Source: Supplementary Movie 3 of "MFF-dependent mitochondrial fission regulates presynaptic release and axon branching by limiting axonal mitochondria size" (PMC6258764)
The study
The authors work on mouse cortical pyramidal neurons and ask what the protein MFF (mitochondrial fission factor, which recruits the fission enzyme Drp1 to the mitochondrial outer membrane) does for mitochondria in axons. Plasmids are electroporated into embryonic cortex at E15.5, and the neurons are then dissociated, cultured and imaged live.

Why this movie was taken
It belongs to the time-lapse work on mitochondria along axons. Two recordings are stacked: top, control shRNA; bottom, MFF shRNA (knockdown of mouse Mff). The only marker named on the frames is mt-mTAGBFP2, a fluorescent protein targeted to the mitochondrial matrix, shown in grey/white; the axon itself is not labelled in the view. The printed clock runs from 00 to 15 min. Scale bar 5 µm. The paper measured motility at 7 and 21 days in vitro; the age of the neurons in this movie is not stated.

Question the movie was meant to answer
How do mitochondria in the axon look and behave over time in control and in Mff-knockdown neurons?

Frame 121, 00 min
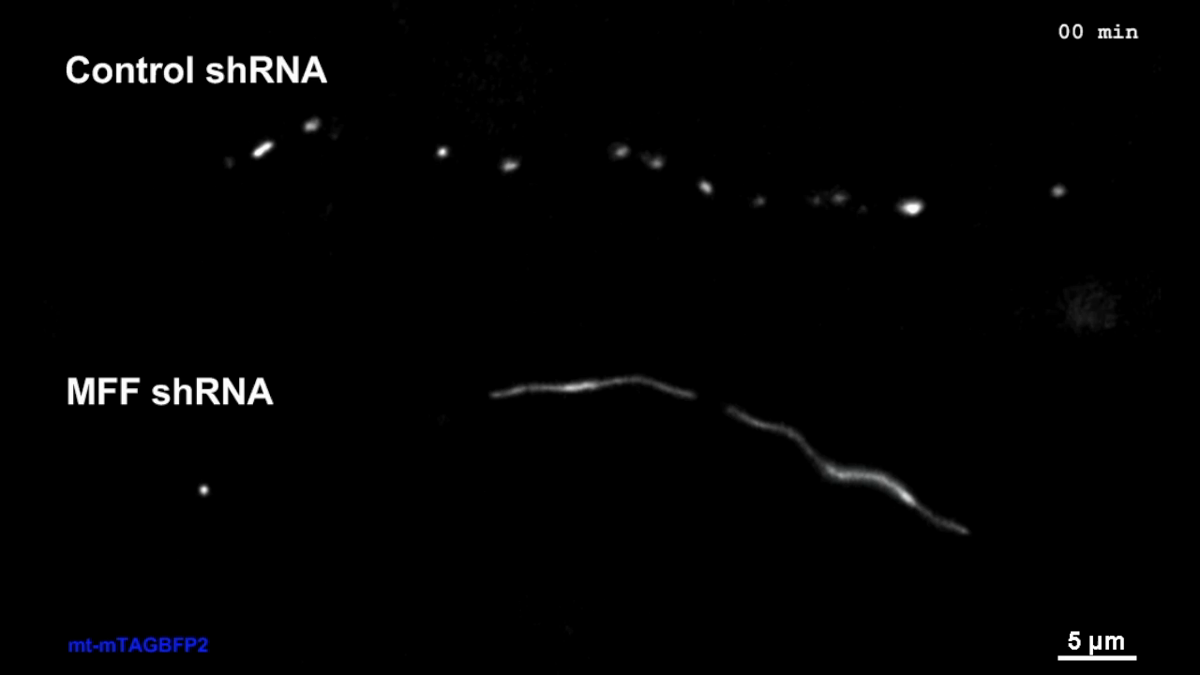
Axonal mitochondria in cortical pyramidal neurons supply ATP and buffer calcium along a process far too long to be served from the soma. Their size reflects a balance: fusion joins them, while Drp1, recruited to the outer membrane by receptors such as MFF, constricts and divides them. In these axons the organelles are typically kept short; microtubule motors carry some of them, and others stay docked, often near presynaptic sites. The experiment lowers MFF and asks what happens to mitochondrial form and behaviour in the axon.

At the start the two axons already differ. The control axon holds about a dozen separate mitochondria, mostly about 1 µm long, strung out with empty stretches between them. The knockdown axon has its matrix marker in two thin tubules, roughly 13 and 18 µm long and about 2 µm apart, plus one isolated dot whose relation to this axon is unclear. This is what fusion with too little fission would produce, built up over the days before imaging. Brighter stretches within the tubules could be thicker matrix or two overlapping mitochondria, so each may not be a single organelle. One frame says nothing yet about motility, fission or fusion.

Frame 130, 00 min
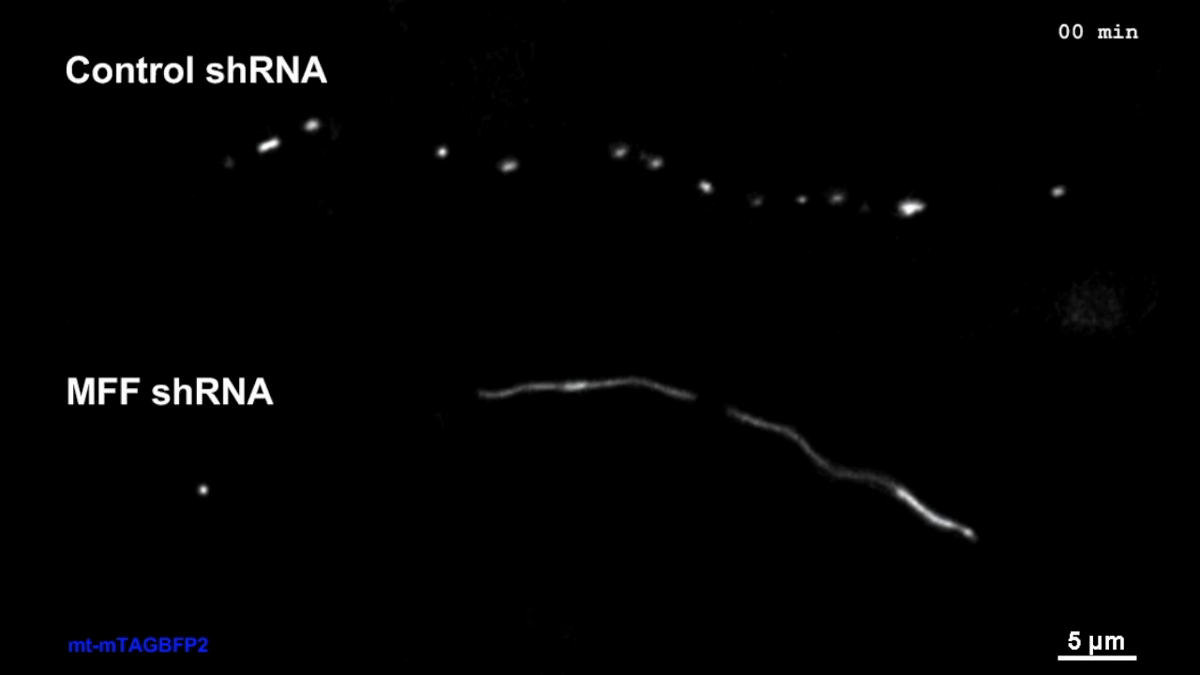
In the knockdown axon, an elongated mitochondrion is probably being hauled alongside a longer, largely stationary one. The bright stretch of matrix marker, about 6 µm long, slides 4–5 µm along the second tubule to its far end within the first clock minute, leaving a dim but continuous tubule behind. It keeps roughly its length and a fairly sharp trailing edge, which favours a separate organelle overlapping its neighbour over thicker matrix; a bulge moving inside one mitochondrion is less likely but not excluded. Motor transport along microtubules would explain the steady, one-way travel, but without knowing where the soma lies, kinesin and dynein cannot be told apart. So losing MFF has not made every long mitochondrion immobile.

In the control axon most mitochondria hold position, as docked organelles would. One faint mitochondrion draws almost 1 µm away from its neighbour, and a short rod shifts about half a micron. Neither axon shows a clear fission or fusion.

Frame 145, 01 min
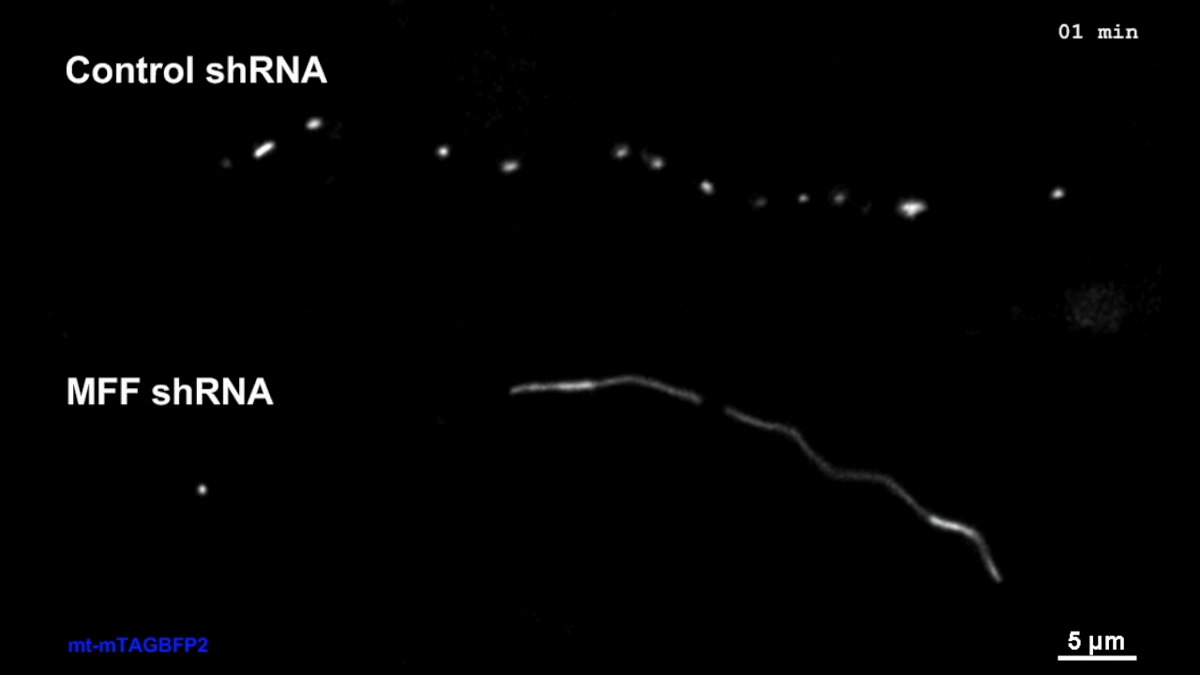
The ~6 µm mitochondrion in the knockdown axon proves to be separate from the long one beside it, and it reverses. It first backs up about 3.5 µm, uncovering the dim tip of its stationary neighbour, then runs 5–6 µm the other way and now overhangs that tip by roughly 3 µm. The overhang is dim and only the shared stretch stays bright, as two overlapping matrices would look; a bulge inside one organelle no longer fits. Its travel is therefore not one-way as I described: kinesin and dynein are probably both engaged, with one or the other dominating.

The first tubule behaves similarly. Its outer end shifts back and forth, net about 2 µm inward, while its bright stretch lengthens slightly, so it too is probably two overlapping mitochondria. Sliding past each other without visibly joining suggests contact alone does not trigger fusion.

Control mitochondria remain docked, apart from the rod shifting about half a micron.

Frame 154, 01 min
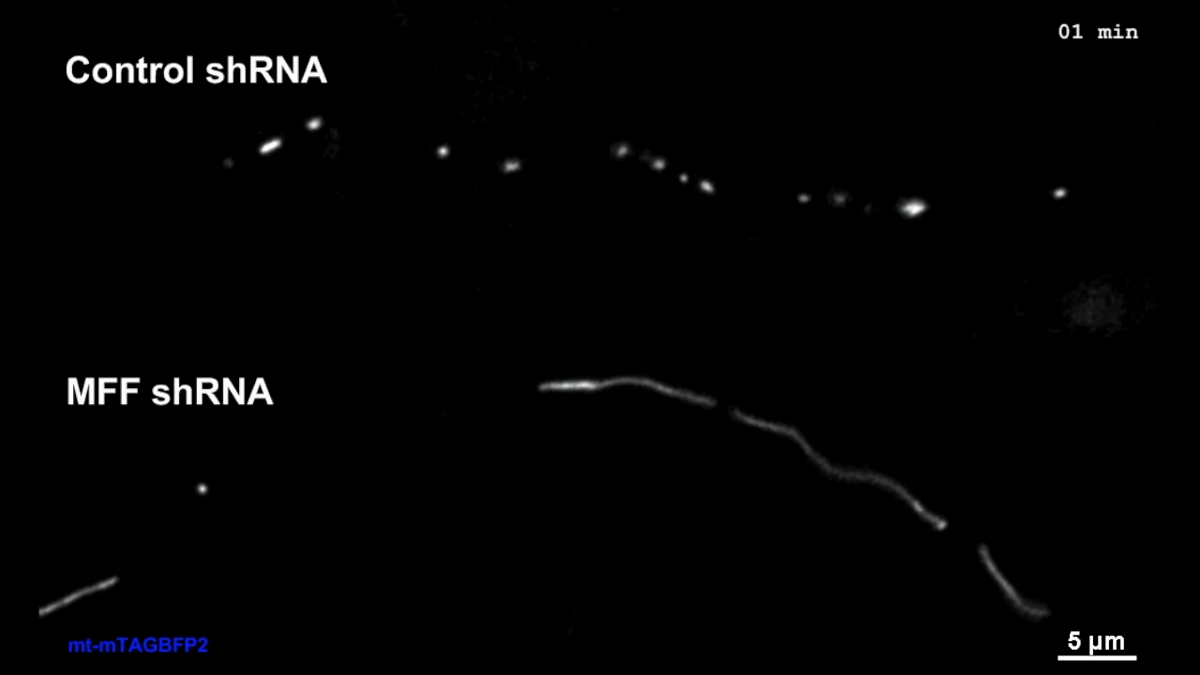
The ~6 µm mitochondrion in the knockdown axon pulls clear of its long neighbour, leaving a gap of about 3 µm. It travels nearly 4 µm outward at constant length while the bright overlap shrinks steadily to nothing, so this is two organelles parting by transport, not fission. The long mitochondrion I called stationary draws its freed tip back about 2 µm and brightens there, as though the passing organelle had dragged on it and the matrix then bunched up. Elastic recoil is a guess; its own motors could also pull it in.

Another elongated mitochondrion, over 5 µm long, moves into view, though whether in the same axon is unclear. The first tubule's outer end slides inward another 2 µm, deepening its overlap. Length alone clearly does not prevent motor transport here.

In the control axon most organelles stay docked. A faint one vanishes and a small one appears about 5 µm away, beyond a docked neighbour: possibly one fast-moving mitochondrion, or focus changes.

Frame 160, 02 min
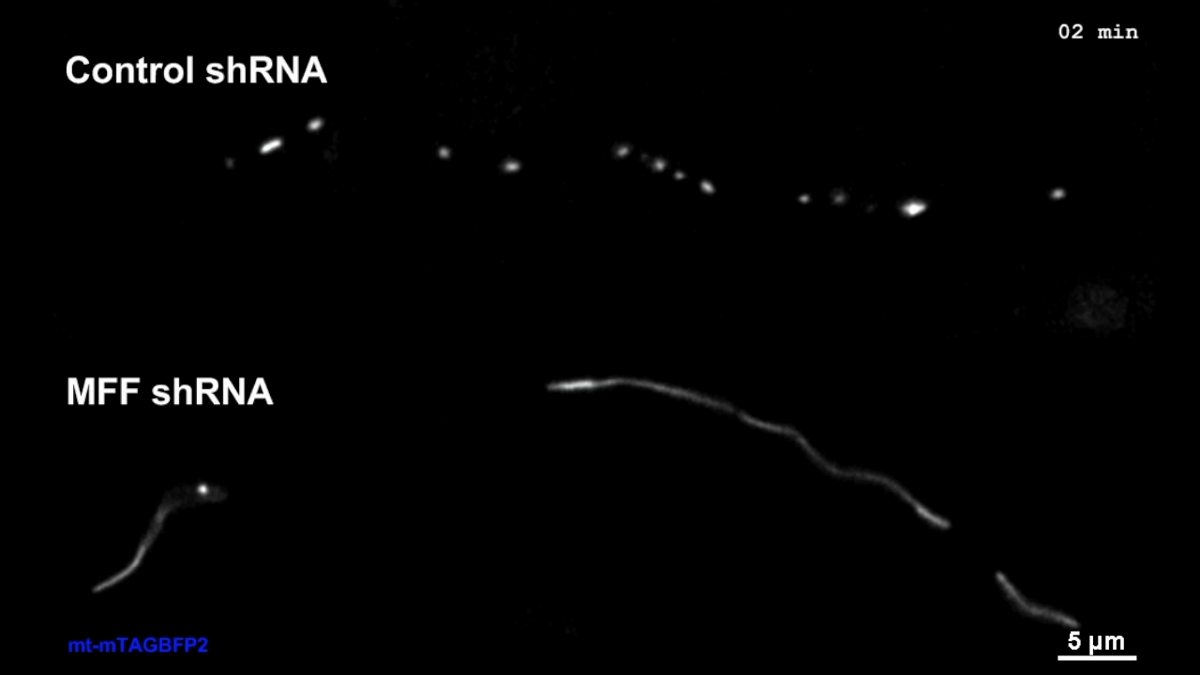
In the MFF-knockdown axon, motors carry a very long mitochondrion quickly and in one direction. The newcomer glimpsed earlier is now fully in view. It is about 11 µm long, and its front has advanced roughly 10 µm in about 20 s, near 0.5 µm/s, passing a turn in its path. Its front reaches and passes the isolated dot, which stays put. The dot is therefore probably a small docked mitochondrion in the same axon, so the knockdown axon holds small organelles too. The front looks dim and broad, most likely because the axon leaves the focal plane.

The ~6 µm mitochondrion keeps its length and moves another 2 µm outward, widening the gap. The first tubule's outer end nearly stops, shifting only about half a micron further inward, while its opposite end runs about 1.2 µm toward the long neighbour and almost meets it. The bright stretch between them shortens slightly. This fits two overlapping mitochondria, one holding still while its partner slides outward from beneath it; stretching of one organelle is also possible. Fusion at the new meeting point cannot be judged without a test of matrix exchange.

Control mitochondria remain docked, so here the very long organelles are the more mobile ones, though this is one axon of each kind.

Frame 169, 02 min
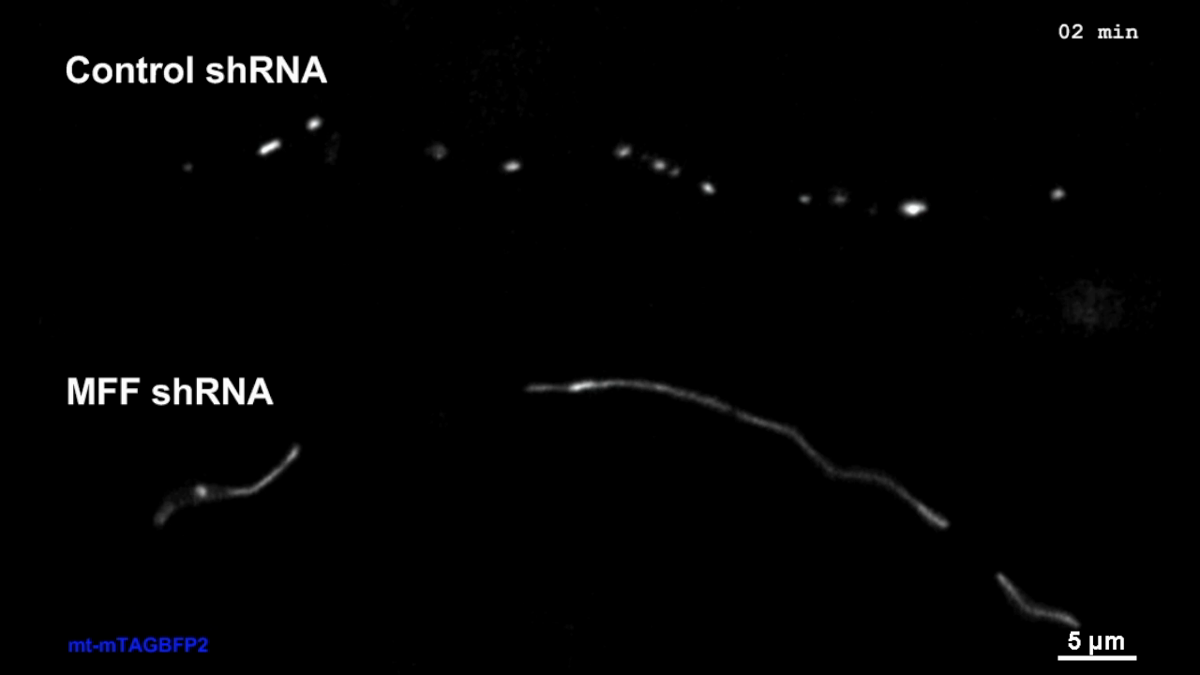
Motors haul the ~11 µm mitochondrion in the MFF-knockdown axon onward as one unit. Front and rear both advance 5–6 µm, the middle of the run being fastest, and its length barely changes. Its dim, broad part belongs to a place along the path: the front sharpens once past it and the rear blurs on entering, so it is most likely a dip out of focus. The dot remains fairly sharp there, so it may lie at another depth, weakening my claim that it shares this axon.

The nearby end of the first tubule slides about 1.3 µm the opposite way, toward this organelle, while its bright overlap shortens. If both share an axon, whose microtubules are known to point plus-end outward, kinesin and dynein are probably both active. The ~6 µm mitochondrion pauses.

In the control axon one faint small mitochondrion shifts about 2.7 µm after holding still, probably a transport burst, and another creeps about half a micron toward its neighbour. The rest mostly remain docked.

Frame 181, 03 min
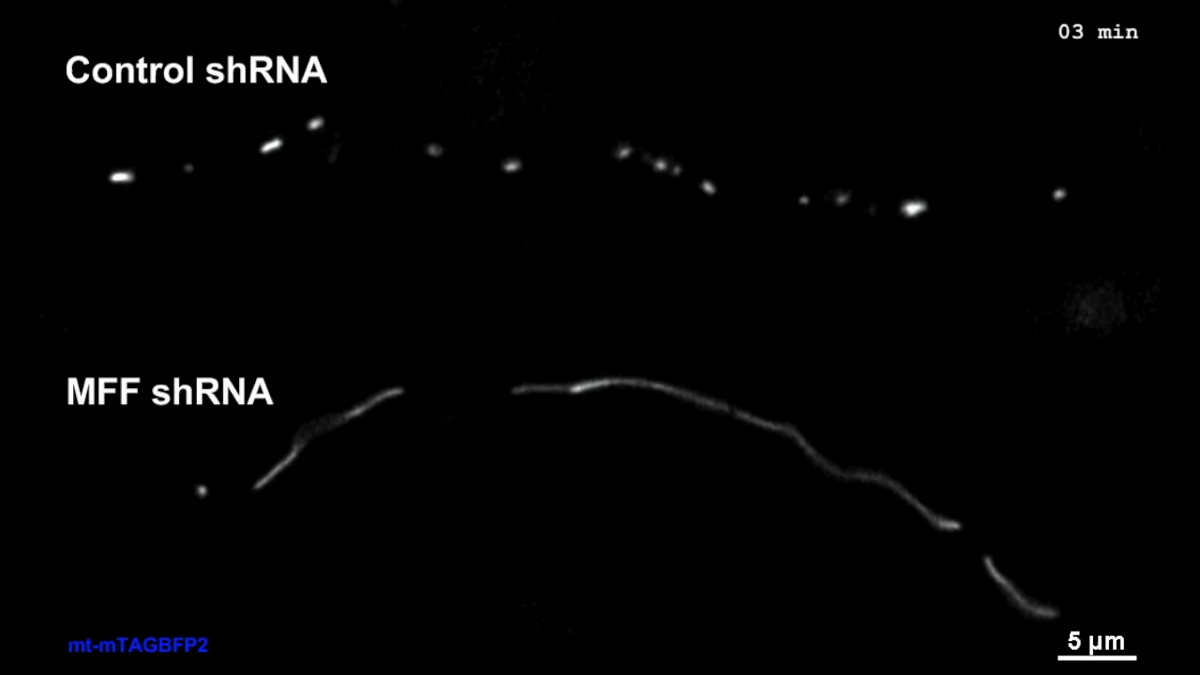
Motors carry mitochondria in both axons now, whatever their length. In the control axon, a bright mitochondrion about 1.5 µm long enters from beyond the field and runs nearly 5 µm toward a faint docked one. This weakens my remark that the very long organelles are the more mobile ones; most of its neighbours still hold position.

In the MFF-knockdown axon, the ~11 µm mitochondrion advances about 7 µm with its length almost unchanged, slowly at first and then in a late burst. Its rear clears the dot, which stays behind and looks unchanged, so they pass without any visible fusion or dragging. The mitochondrion blurs at a second place along its path, probably another dip out of focus. It now heads toward the near end of the first tubule, about 7 µm away, making a shared axon more likely.

The ~6 µm mitochondrion reverses about 1.3 µm toward its long neighbour in one early jump, then pauses. The neighbour's tip creeps about 0.8 µm toward it, narrowing the gap to about 3 µm.

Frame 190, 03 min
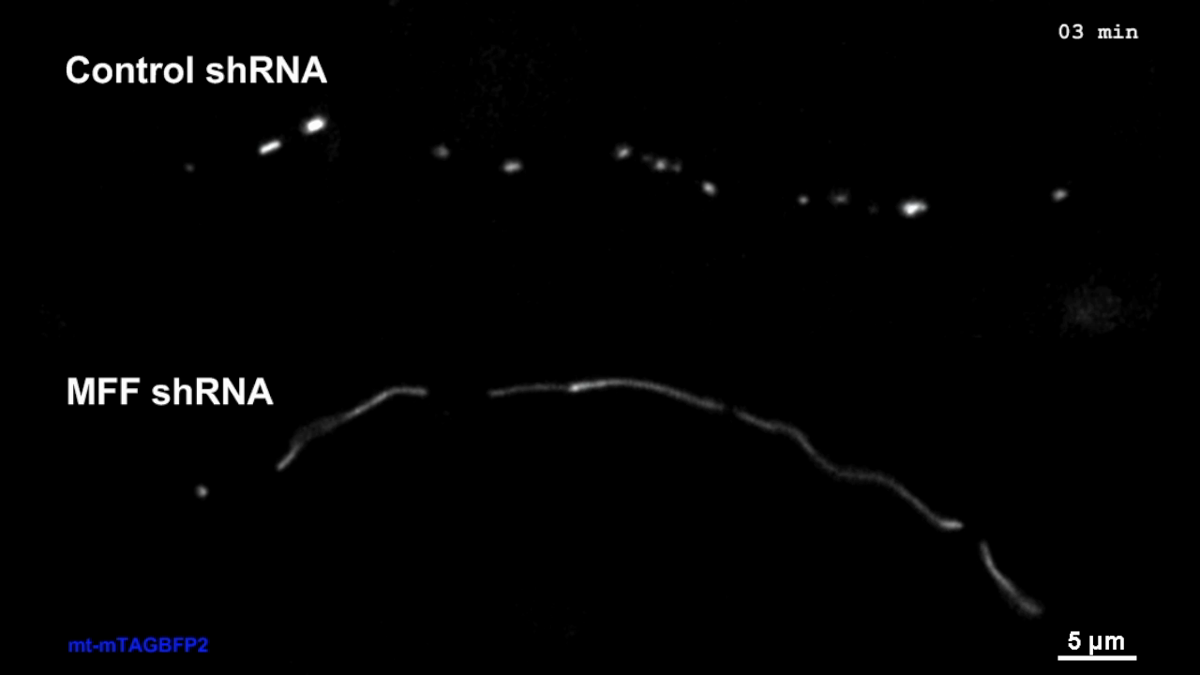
In the control axon, motors carry one small mitochondrion past docked ones without visibly merging with them. The ~1.5 µm newcomer covers about 13 µm at a fairly steady pace. It overlies the faint mitochondrion, then the bright rod, whose signal swells and returns as it leaves; it now sits over the next small organelle, brightening it. Both passed mitochondria remain in place, which fits overlap in the same axon. A brief kiss-and-run fusion cannot be excluded without tracking matrix exchange.

In the MFF-knockdown axon, transport is intermittent. The ~11 µm mitochondrion nearly stops, then jumps about 1.5 µm, while the facing end of the first tubule advances a similar distance, also late. Their gap shrinks from about 7 to 4 µm, consistent with motors pulling in opposite directions. The tubule's other end draws slightly off the long neighbour, reopening a gap just under 1 µm, so their end-to-end contact probably did not become fusion. The ~6 µm mitochondrion wavers, then moves about 1 µm toward that neighbour's other end.

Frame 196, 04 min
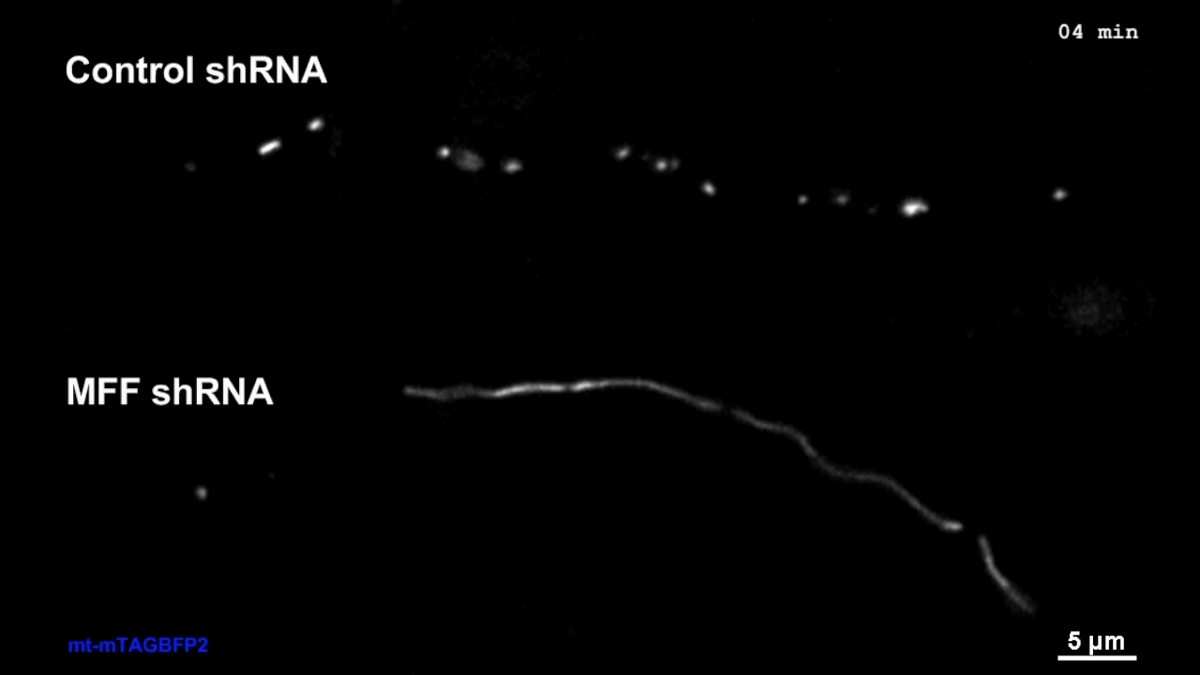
In the MFF-knockdown axon, motors drive the ~11 µm mitochondrion into the first tubule and then alongside it. Its rear advances about 4 µm as the ends meet, then about 6 µm more at nearly constant length. A new bright stretch, about 4.5 µm long, starts at the tubule's unmoved near end, as expected when two matrices lie side by side. Fusion should even out the marker, but fused matrices in a companion recording of a knockdown axon took minutes to do so, so these few seconds cannot exclude it. The shared axon is now likely. The front ends just short of the tubule's older bright stretch, and whether that organelle blocks it is a guess. A very faint speck appears behind the departing rear and shifts about 2 µm backward. It is probably a small mitochondrion uncovered by the passage; shedding from the rear is possible.

In the control axon, the ~1.5 µm mitochondrion runs another 10 µm, leaving one docked organelle and passing a second. Both stay in place. It looks swollen probably because it is out of focus.

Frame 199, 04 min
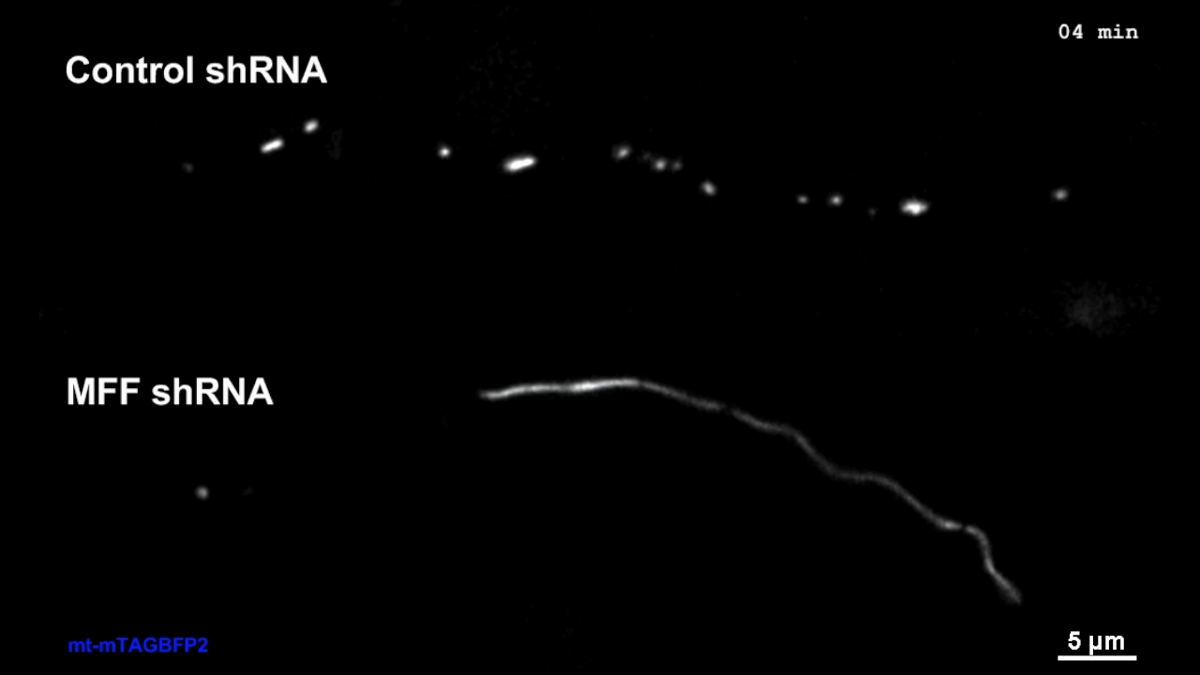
In the MFF-knockdown axon, motors pull the ~11 µm mitochondrion almost entirely alongside the first tubule. Its rear advances about 5 µm, to just behind the tubule's near end, and the bright overlap grows to about 10 µm, close to the travelling organelle's own length. The older bright stretch is now bridged and is brightest where three matrices would coincide, so my guess that the organelle there blocked the front looks wrong. The tubule beyond stays dim, giving no sign of matrix mixing, though fusion cannot be excluded from this marker alone.

The very faint speck moves another 2 µm backward, toward the docked dot, which suits independent transport of a small mitochondrion. The ~6 µm mitochondrion slides over 1 µm inward, almost closing its gap with the long neighbour; a narrow dip still separates them.

In the control axon, the travelling mitochondrion covers only about 3 µm and now overlies the next docked one, together forming a bright rod about 2 µm long. It is sharp again, supporting defocus rather than swelling.

